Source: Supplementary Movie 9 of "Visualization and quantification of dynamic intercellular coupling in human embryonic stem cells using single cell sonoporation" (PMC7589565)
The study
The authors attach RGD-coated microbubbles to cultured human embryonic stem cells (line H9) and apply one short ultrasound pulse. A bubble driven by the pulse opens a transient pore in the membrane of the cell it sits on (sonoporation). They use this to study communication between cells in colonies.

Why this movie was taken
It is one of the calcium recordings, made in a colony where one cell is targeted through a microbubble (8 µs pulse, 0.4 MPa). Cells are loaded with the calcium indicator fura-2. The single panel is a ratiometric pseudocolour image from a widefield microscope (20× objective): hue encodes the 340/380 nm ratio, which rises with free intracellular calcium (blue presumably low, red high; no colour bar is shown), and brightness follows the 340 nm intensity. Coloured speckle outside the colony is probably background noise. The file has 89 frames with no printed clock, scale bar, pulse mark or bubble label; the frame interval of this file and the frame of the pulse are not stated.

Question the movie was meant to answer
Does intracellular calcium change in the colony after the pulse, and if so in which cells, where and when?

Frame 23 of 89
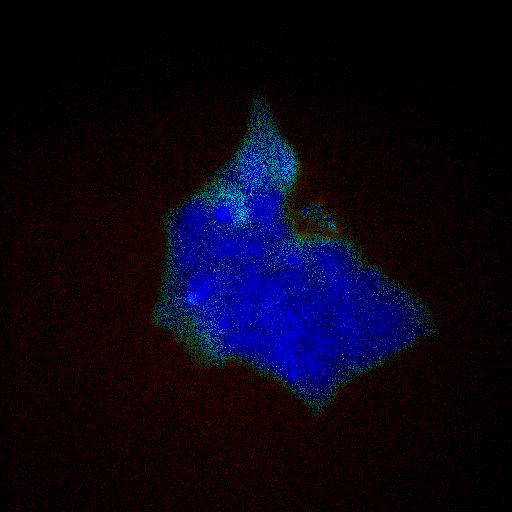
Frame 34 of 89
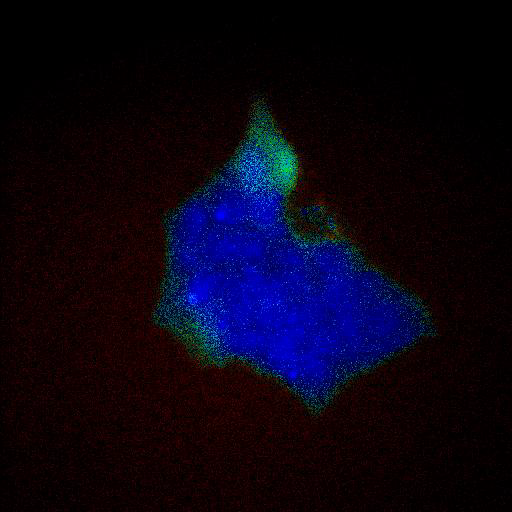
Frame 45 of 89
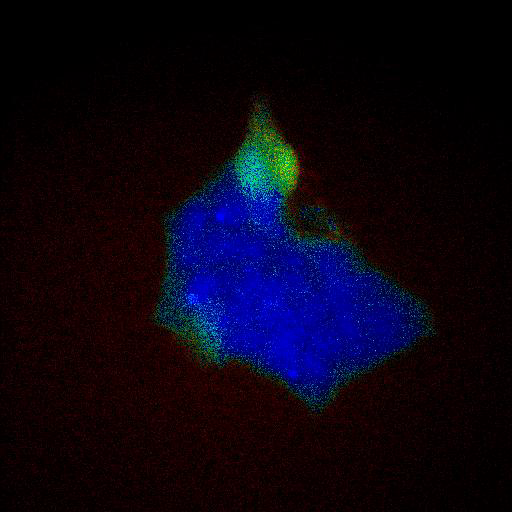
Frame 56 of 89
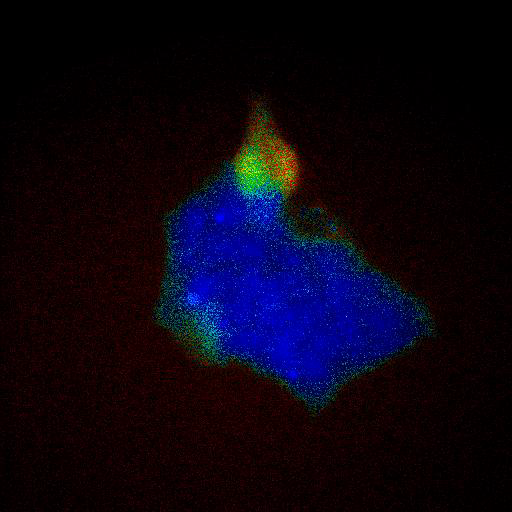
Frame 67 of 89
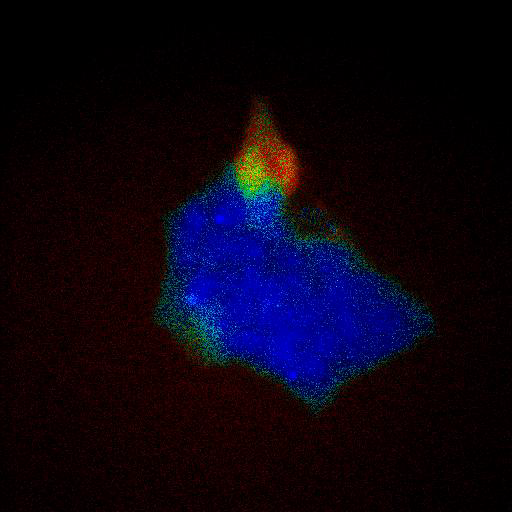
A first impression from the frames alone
A slow calcium load far outlasts the transients, then partly reverses without gross dye loss. Frames show the fura-2 ratio climbing from about frame 22, reaching a very high level near frame 60 and easing from about 79 to 83, while other responders rise and recover within several frames. Cells in the same colony thus show two calcium programmes. Inference: a small membrane leak that slowly reseals, store-operated entry or a lasting ATP signal could do this. Saturation may hide the true peak.

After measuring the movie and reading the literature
Slow calcium load beside a burst stem cell
After ultrasound burst one cell in a human stem-cell colony, four nearby regions gave calcium pulses of about 15 seconds while two cells above the wound filled slowly for about 200 seconds and then began to recover, a course the paper already plots but does not explain.

The cause of the slow load cannot be tested here: this recording has no propidium iodide, calcium-free medium or blocker. The load itself is real and is already plotted in the paper.

When a microbubble punctures one cell at the edge of the colony, that cell floods with calcium at frame 11 and loses most of its dye, brightness falling from about 129-140 to 27. Four nearby regions give ordinary transients: peaks at frames 16-20, about 15 s above half-maximum, 94-99% recovery in 4 of 4.

Two of two cells in the upper lobe behave differently. Both need until about frame 60 to reach 90% of their rise and stay raised for over two minutes. The right one, next to the wound, recovers about 7% by the end; the left one recovers half. The 340 nm brightness rises 17-31% with the ratio, so gross dye loss is excluded, though 10-20% is not. Red clipping blurs the right cell's peak, but the paper's unclipped traces also top out near 200 s.

Fig 8C plots these cells as 7 and 8, and the text treats them as late members of a discontinuous wave with speeds of 0.27 and 0.15 um/s. I read the slow course as a second load after a small early response, because both cells cross a low threshold at about the time of the fast wave and the left one pauses before climbing. Whether the left cell truly precedes cell 6 depends on the threshold: it leads at 0.01, ties or lags at 0.05, and lags far behind at 0.10.

Injury-fed entry, through a small tear or junctions with the dead cell, is my first choice at about 0.4. Several measurements count against it. Only one of three intact regions facing the wound ramped. A weaker slow rise also appears at the far lower-left edge within a few frames of the pulse, which suits a spreading signal better. The rise does not slow as a closing hole predicts, and published laser holes close in 5-7 s. ATP receptors or store-operated entry follow at about 0.3.

Movie S11 has a slow, partly reversible rise around its target, but I saw no fast responders there, so the two-course contrast repeats in 0 of 5 movies opened. The nearest other paper opened found slow, sustained calcium in cardiomyocytes and fast transients in non-myocytes around a killed cell. What remains new is a narrow re-reading of two cells.

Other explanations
1. ATP receptors and/or store-operated entry (about 0.3; raised). For: the distant lower-left slow patch starting within a few frames of the pulse; slower, milder calcium responses with little poration beside cavitation bubbles. Against: highest load in two adjacent cells; paper's non-contact cells silent. No blocker used.
2. Failing calcium clearance in stressed cells (about 0.15). For: a rise that does not slow until late. Against: cell 8 recovers by half, dye kept to frame 89. Later survival unknown.
3. Dye loss or autofluorescence (under 0.05). For: the lysed target stays red at V about 27, and Fig 8C cells 1 and 2 drift up late. Against: lobe V rises 17-31%.
4. Focus, shape or thin-edge effects (about 0.04 for the lobe). For: the lower-left patch and tip are dim. Against: lobe cells are bright, edges shift little, the ratio reverses.
5. Stray light from the target (under 0.02 for the ramp; possible at frames 11-13 in the lobe). Against: regions as near the target, below the lobe, rise only 0.002-0.027 by frames 18-20 against 0.04-0.085 in the left cell; the target fades while the lobe climbs.
6. Unrelated spontaneous rise (about 0.04). Against: flat frames 1-10, onset soon after the pulse; but only about 35 s of pre-pulse time.

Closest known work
PMC7589565 (source; opened): same cells and traces already plotted.
Nearest other paper: PMC7771078 (opened). Laser killing of one cardiac cell gives slow, sustained, recovering calcium in coupled cardiomyocytes and fast transients in non-myocytes; gap-junction flow and calcium-gated uncoupling proposed. Differs: the two courses belong to two cell types there, to one line in one colony here. What is left as new: only the reading that the slow course is a separate load after a small early response.
PMC8476025 (opened): cavitation tears surviving cells at a wound margin; gap-junction calcium spread in 15-20 s. PMC7895973 (opened): peak calcium taken as hole closure, 5-7 s. PMC8058710 (opened): fast responses with poration, slower milder ones without, in isolated HEK293T cells.
PMC12111609, PMC10598858, PMC3629559: seen in search listings only, not opened.

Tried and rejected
Tested and not enough to explain the lobe: dye loss, repeated frames, lobe motion, stray light. Withdrawn from my first report: a flat claim that cell 8 starts before cell 6 (threshold-dependent), and dismissal of the lower-left slow patch (real above its matched edges). Limited: spontaneous drift, with only 10 pre-pulse frames here; S6, S8 and S11 showed no comparable pre-pulse ramp over 84-100 frames, but S7 thin edges did move and S6 had isolated block excursions to 0.24. A true 380 trace cannot be recovered from pseudocolour. Cell borders, including whether right half and tip are one cell, are judged by eye. Ten searches found no direct match besides the source.

